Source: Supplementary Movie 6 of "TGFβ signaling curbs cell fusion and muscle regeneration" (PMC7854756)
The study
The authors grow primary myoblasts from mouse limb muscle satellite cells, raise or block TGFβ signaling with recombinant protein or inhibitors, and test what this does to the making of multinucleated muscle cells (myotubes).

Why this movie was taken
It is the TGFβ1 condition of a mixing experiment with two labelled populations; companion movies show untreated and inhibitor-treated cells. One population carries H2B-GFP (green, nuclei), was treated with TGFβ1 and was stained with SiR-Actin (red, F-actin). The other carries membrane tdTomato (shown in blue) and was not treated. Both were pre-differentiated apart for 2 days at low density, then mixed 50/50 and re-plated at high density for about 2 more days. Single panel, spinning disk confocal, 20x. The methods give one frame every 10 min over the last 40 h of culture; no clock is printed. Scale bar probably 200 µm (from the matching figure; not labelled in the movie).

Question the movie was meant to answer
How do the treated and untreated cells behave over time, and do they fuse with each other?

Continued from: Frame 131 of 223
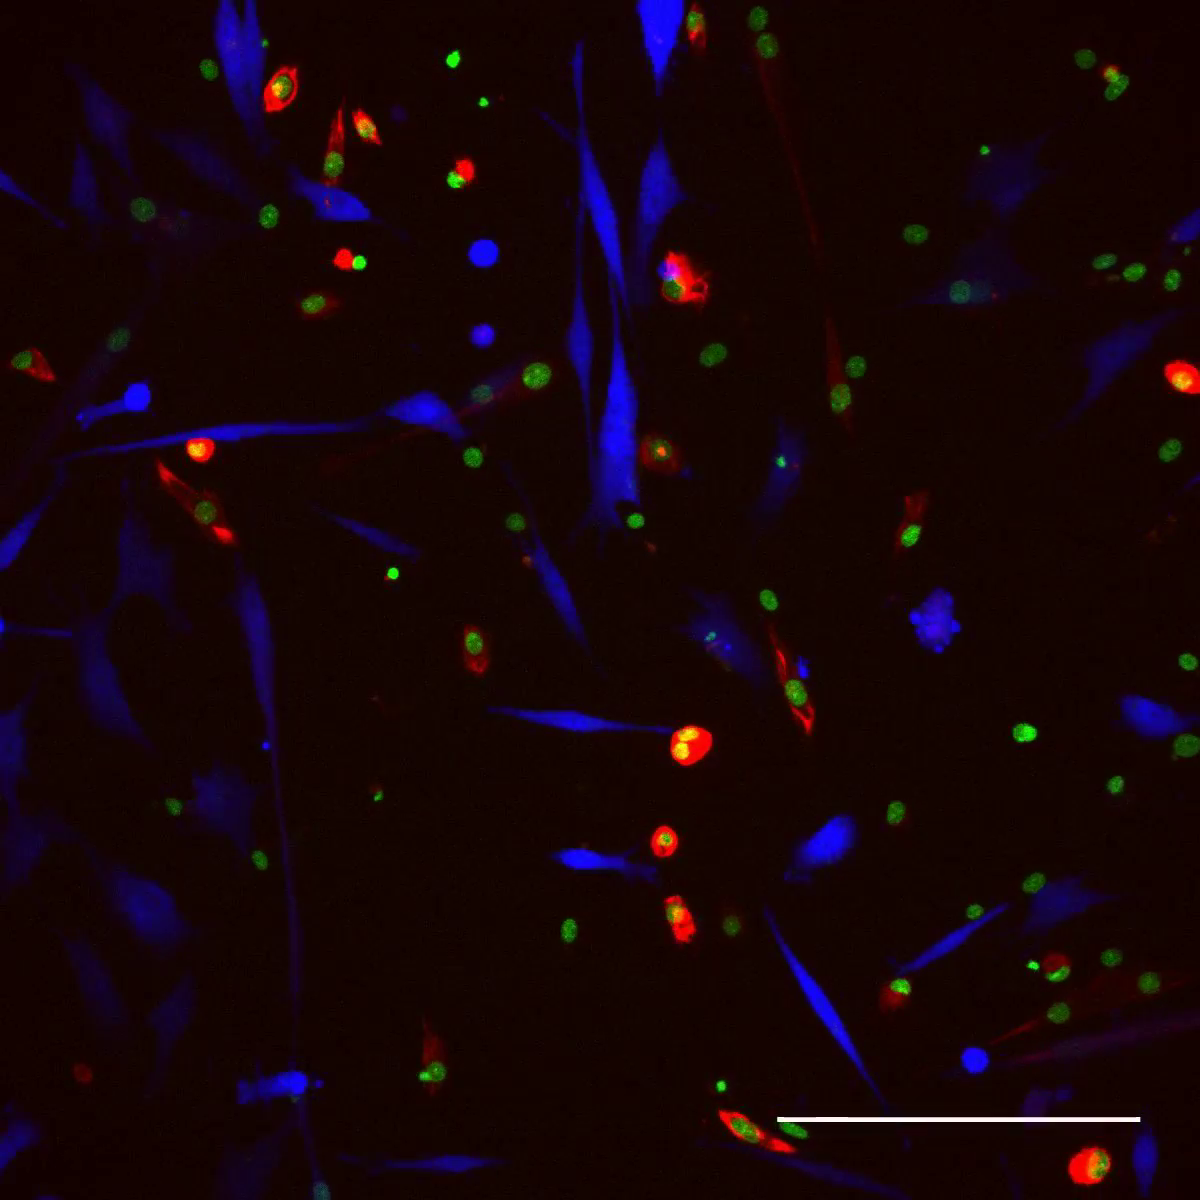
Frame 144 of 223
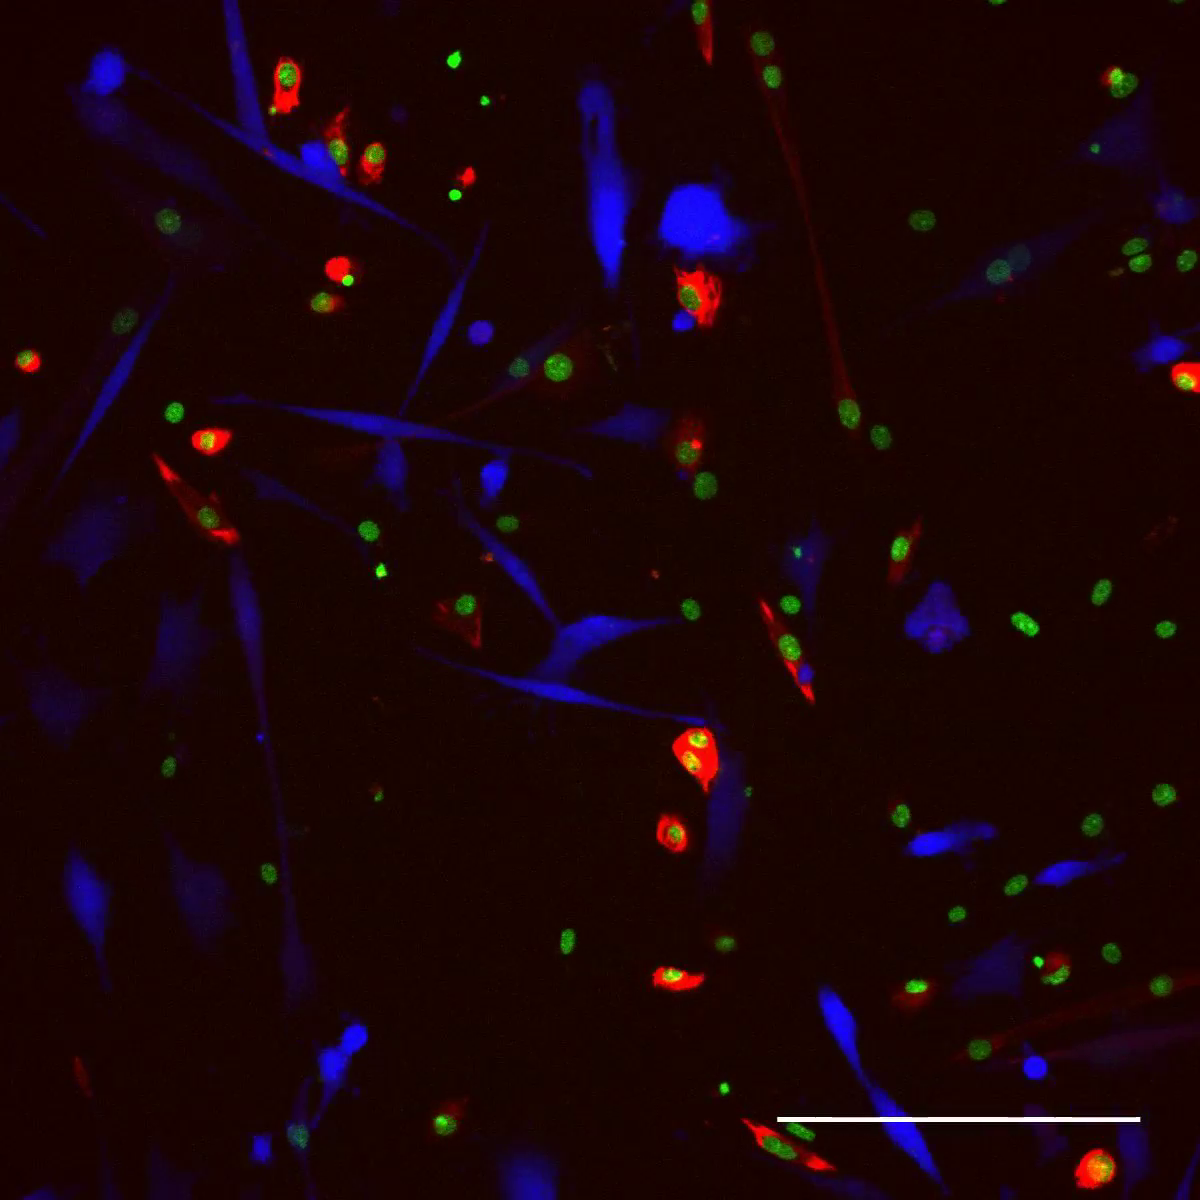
Some untreated cells are still dividing, so two days of pre-differentiation did not take them all out of the cell cycle. Beside the central mixed pair, a tdTomato spindle rounds up and becomes two small cells within about 40 minutes, which then re-spread. A second cell does the same nearby. This corrects my assumption that rounding and splitting reflect only adhesion, and means some close pairs are probably sisters.

The central untreated line-up comes apart, so it was overlap. A large untreated cell crawls about 100 µm to an actin-rich treated cell without visible mixing, and the compact binucleate treated cell stays tdTomato-free despite contact.

The right-side mixed cell keeps its clear and fainter H2B-GFP nuclei in contact within one tdTomato spindle, with the fainter at roughly a third of the other's brightness. A persistent pair fits one binucleate cell; the faint nucleus may be untreated, importing H2B-GFP from shared cytoplasm. In the centre, the mixed spindle and its brighter treated neighbour again advance together, still with tdTomato on one side only. On the upper-right treated strand, the upper nuclei move as a pair, but one lower nucleus slips past its neighbour, so it probably belongs to another cell.

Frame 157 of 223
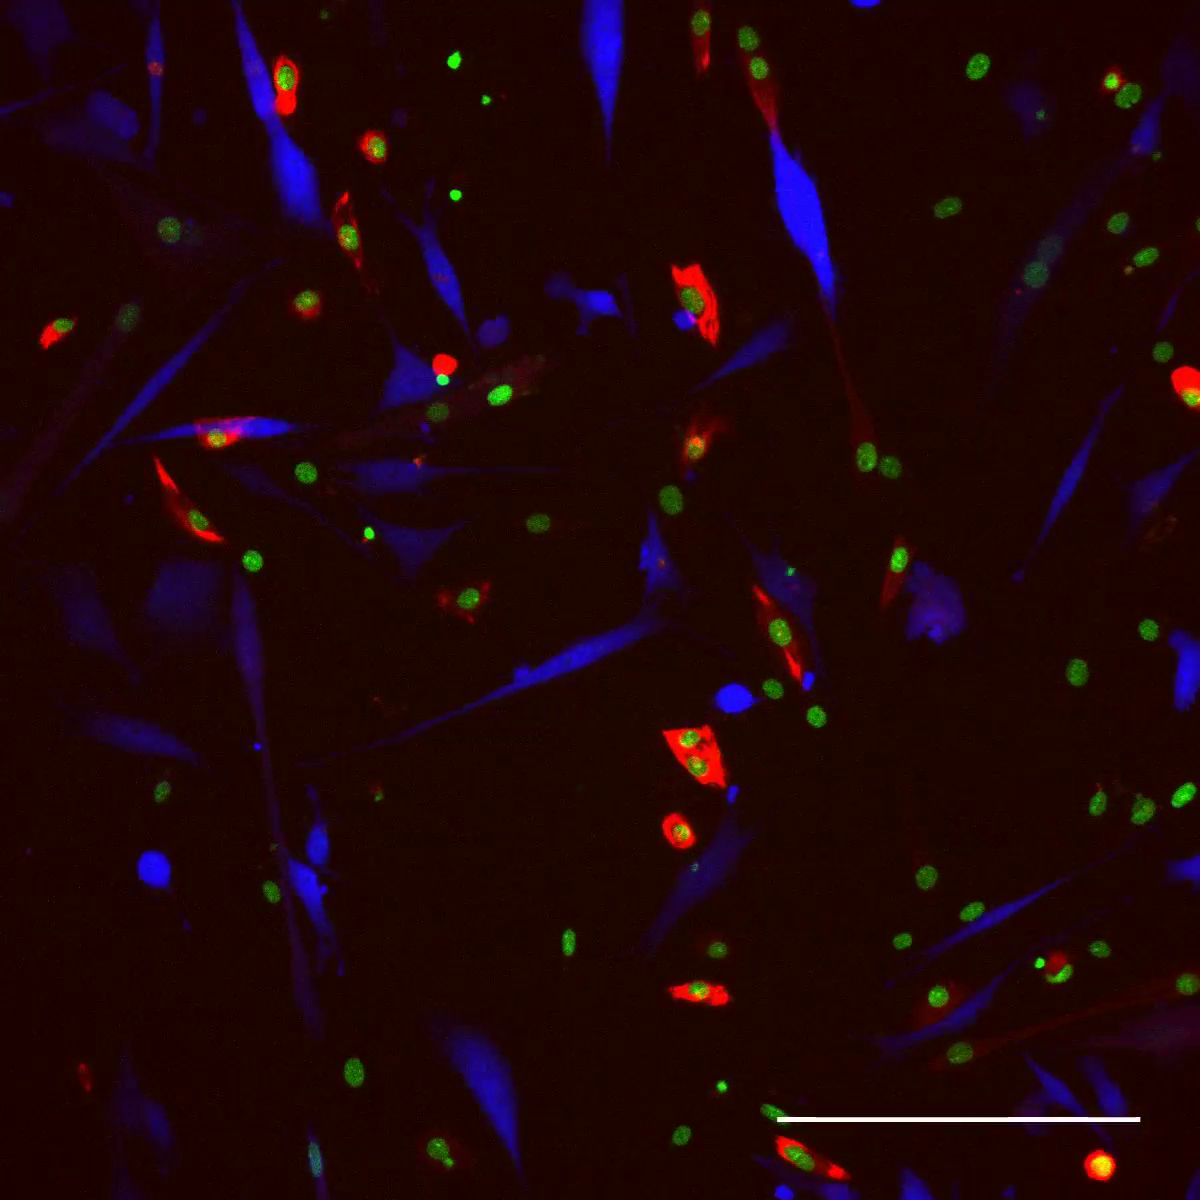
The central mixed spindle now merges with its bright treated neighbour, making a larger myotube. Until late in the third hour before this moment ends, tdTomato lay along one side only; then, within about 30 minutes, that sharp border disappears, both bodies contract together with their SiR-Actin, and what re-extends is a single body with faint, even tdTomato around both nuclei. This redistribution is what membrane merger would give. The nuclei then move the same way along the new body, mostly late, although their gap widens.

An untreated cell has found the long upper-right treated strand and lined up on it, the most extensive contact yet between the populations. A large rounded tdTomato cell crawls off its actin-rich neighbour, reaches the strand within about an hour, stays broad, then stretches along it in the last 20 minutes. Its tdTomato stops short of both treated ends, so this is probably adhesion and contact guidance rather than fusion.

The right-side pair of H2B-GFP nuclei travels about 20 µm together as its tdTomato spindle pivots. An untreated cell drags a treated cell's compact actin and H2B-GFP remains roughly 80 µm, showing how corpses can mimic fusion. On the left, a tdTomato spindle newly overlaps a treated cell. The compact binucleate treated cell remains tdTomato-free.

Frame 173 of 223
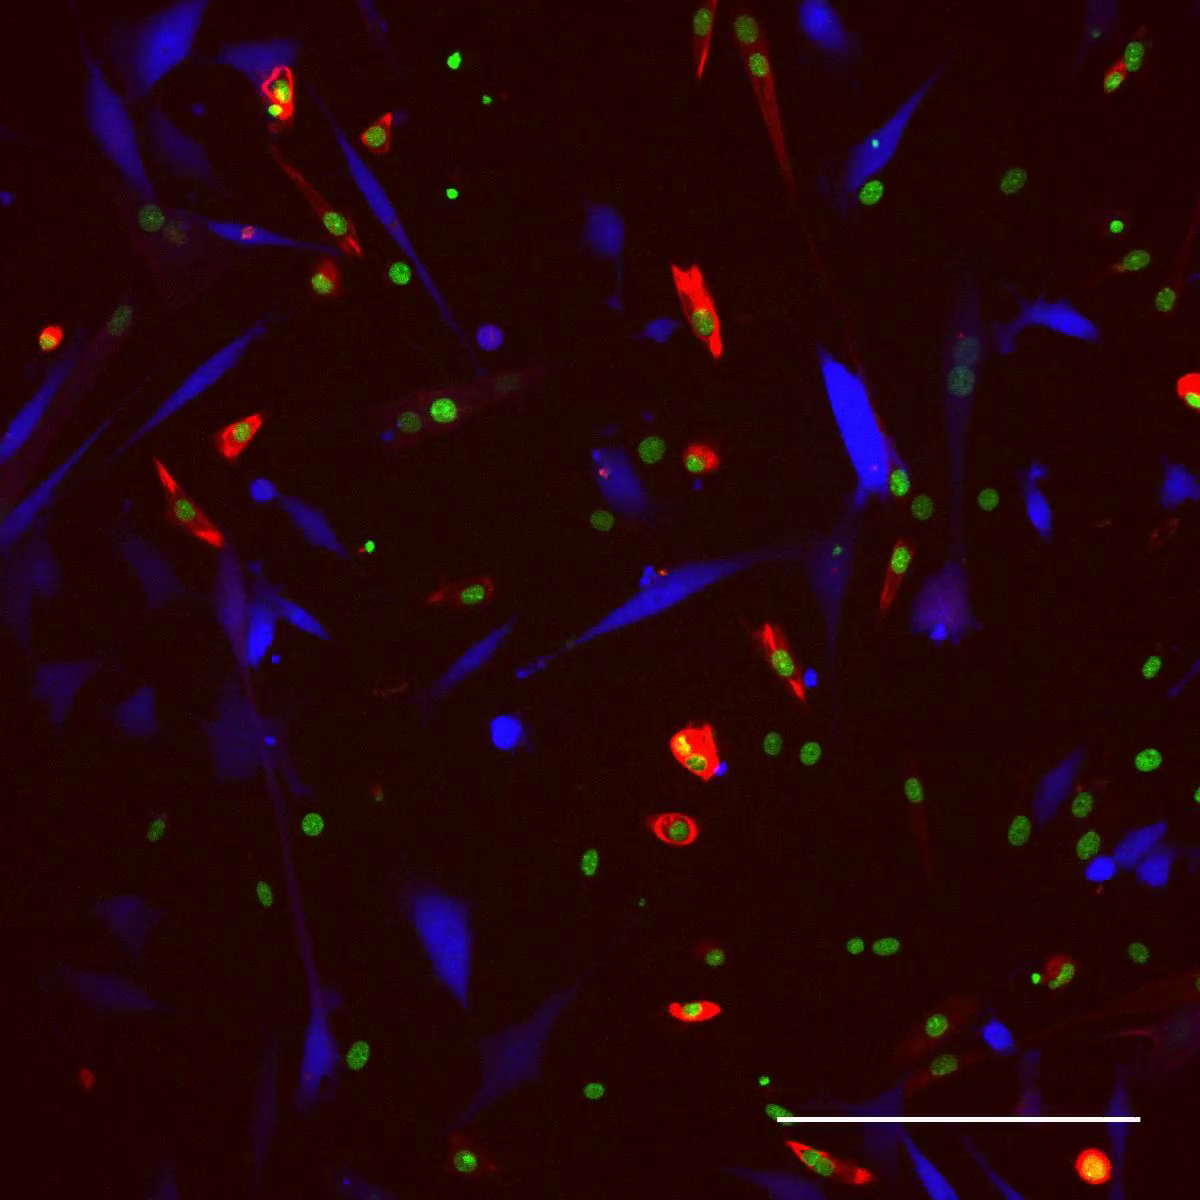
A few mixed cells now move and arrange their nuclei as single cells, although most contacts between the populations remain only adhesion. The right-side pair of H2B-GFP nuclei travels about 70 µm side by side inside its tdTomato spindle, making chance overlap very unlikely; a thin process from this spindle ends by meeting a compact untreated cell that has sat still beside the strand. In the central myotube the bright nucleus moves toward the dimmer one, and a third, much fainter nucleus becomes clear in the same body. This last one is probably the untreated partner's, importing H2B-GFP made in the shared cytoplasm, though focus could contribute. A similar dim pair lies in a spread upper-left cell.

The large untreated cell slides over 100 µm down the upper-right treated strand to its lower nuclei, leaving the upper pair behind with no tdTomato, which supports contact guidance over fusion. The tdTomato spindle on the left soon leaves its treated neighbour, so that overlap was not fusion either. The compact binucleate treated cell contracts late and stays unmixed.

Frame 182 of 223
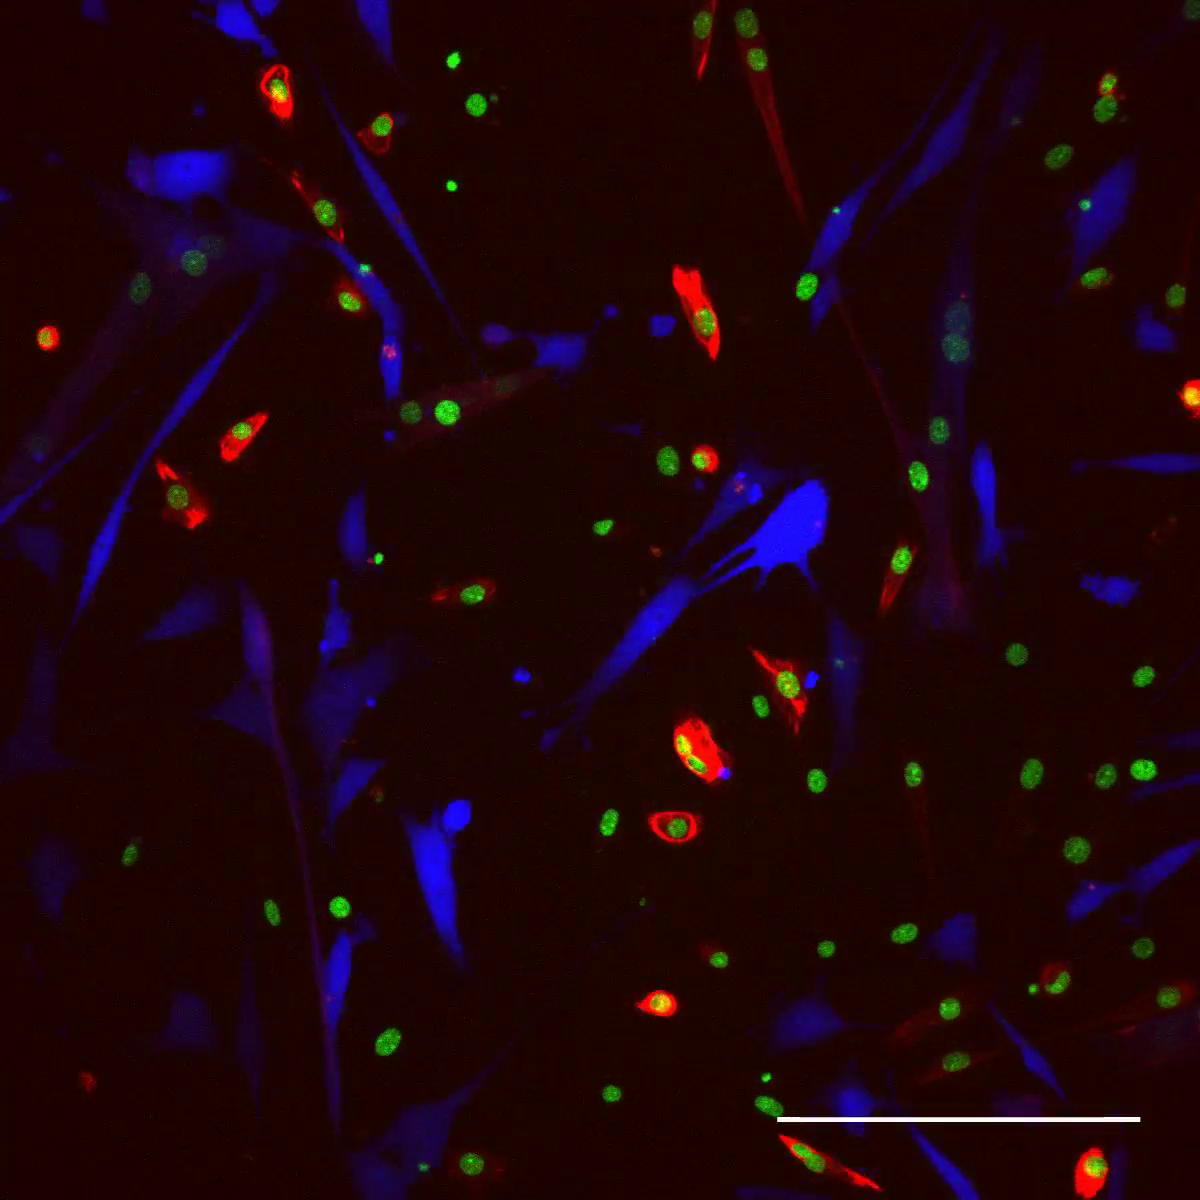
An untreated cell fuses with treated cells beside the right-hand mixed cell, and two mergers are caught. A compact tdTomato cell has sat still here with a sharp outline. Within one 10-minute step just after the interval begins, its tdTomato falls by almost half and floods a faint band running up past the nearest treated nucleus, as membrane label does when it spreads over a joined surface. About 80 minutes later, again within one step, tdTomato drops another third, enters the foot of the treated actin strand and replaces its pure SiR-Actin edge. The treated nucleus of the first partner then travels up the new cytoplasm and the strand's brighter nucleus starts down. Kinesin and dynein position nuclei in developing muscle (PMC4270490), and probably do so here.

The pair of dim nuclei lies against this body without joining it, as overlap or contact. The large untreated cell lets go of the strand, trailing retraction fibres and taking no nucleus, so its contact was adhesion. Another untreated cell stretches along the mixed spindle, then slides off.

In the upper-left cell, tdTomato around the dim pair about doubles as an untreated cell on top loses part of its outline, probably another merger; a third nucleus closes to about 33 µm. The central mixed group barely moves, and the compact binucleate treated cell stays unmixed.

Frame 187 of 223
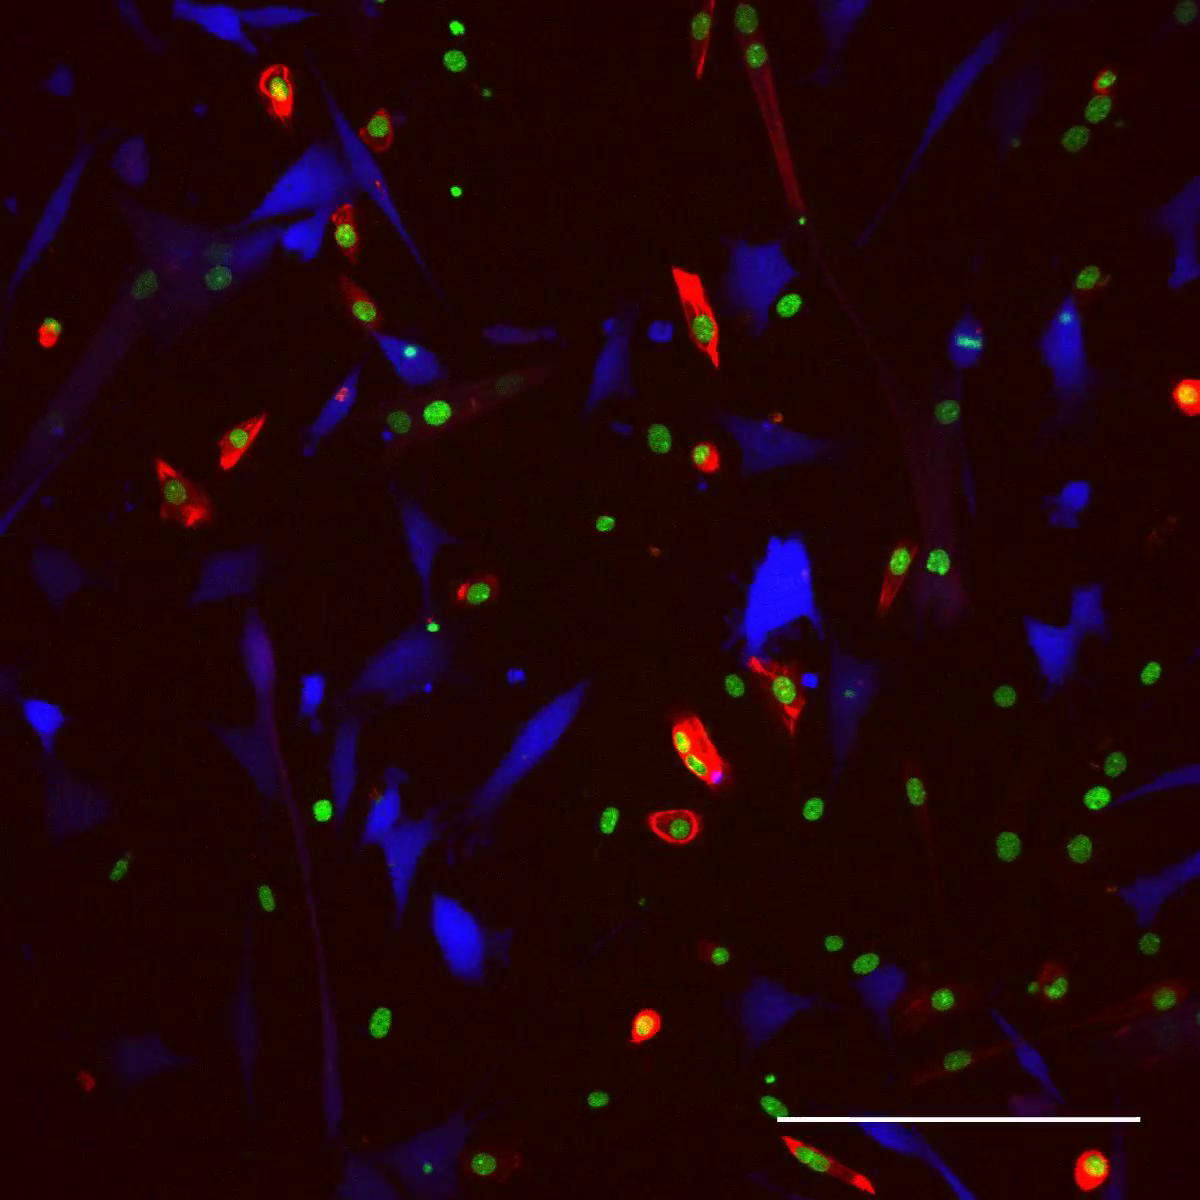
The right-side mixed cell is entering mitosis, which real myotube nuclei normally cannot do. Its dim H2B-GFP nuclei draw close, then condense into bright chromatin; within about 10 minutes the tdTomato spindle rounds up around a single bar, apparently a metaphase plate. Simultaneous condensation, with both chromosome sets probably on one spindle, strongly supports shared cytoplasm. However, this is a cycling mixed binucleate cell, perhaps fused before cell-cycle exit, rather than a post-mitotic myotube.

The rounding also shows that this cell never joined the syncytium that has just formed beside it. The two treated nuclei there stay uncondensed in a body bearing both SiR-Actin and diluted tdTomato, continuous with the foot of the former untreated cell and with the actin strand. The brighter nucleus slides about 45 µm down this body to the foot, probably pulled by motors in the shared cytoplasm, while the other stays near the top. The foot's tdTomato keeps fading as the label spreads.

Elsewhere, a rounded untreated cell separates from its spindle partner, and the large untreated cell crawls to a treated cell without visible mixing. The upper-left pair moves away from its third nucleus, leaving that grouping unresolved.

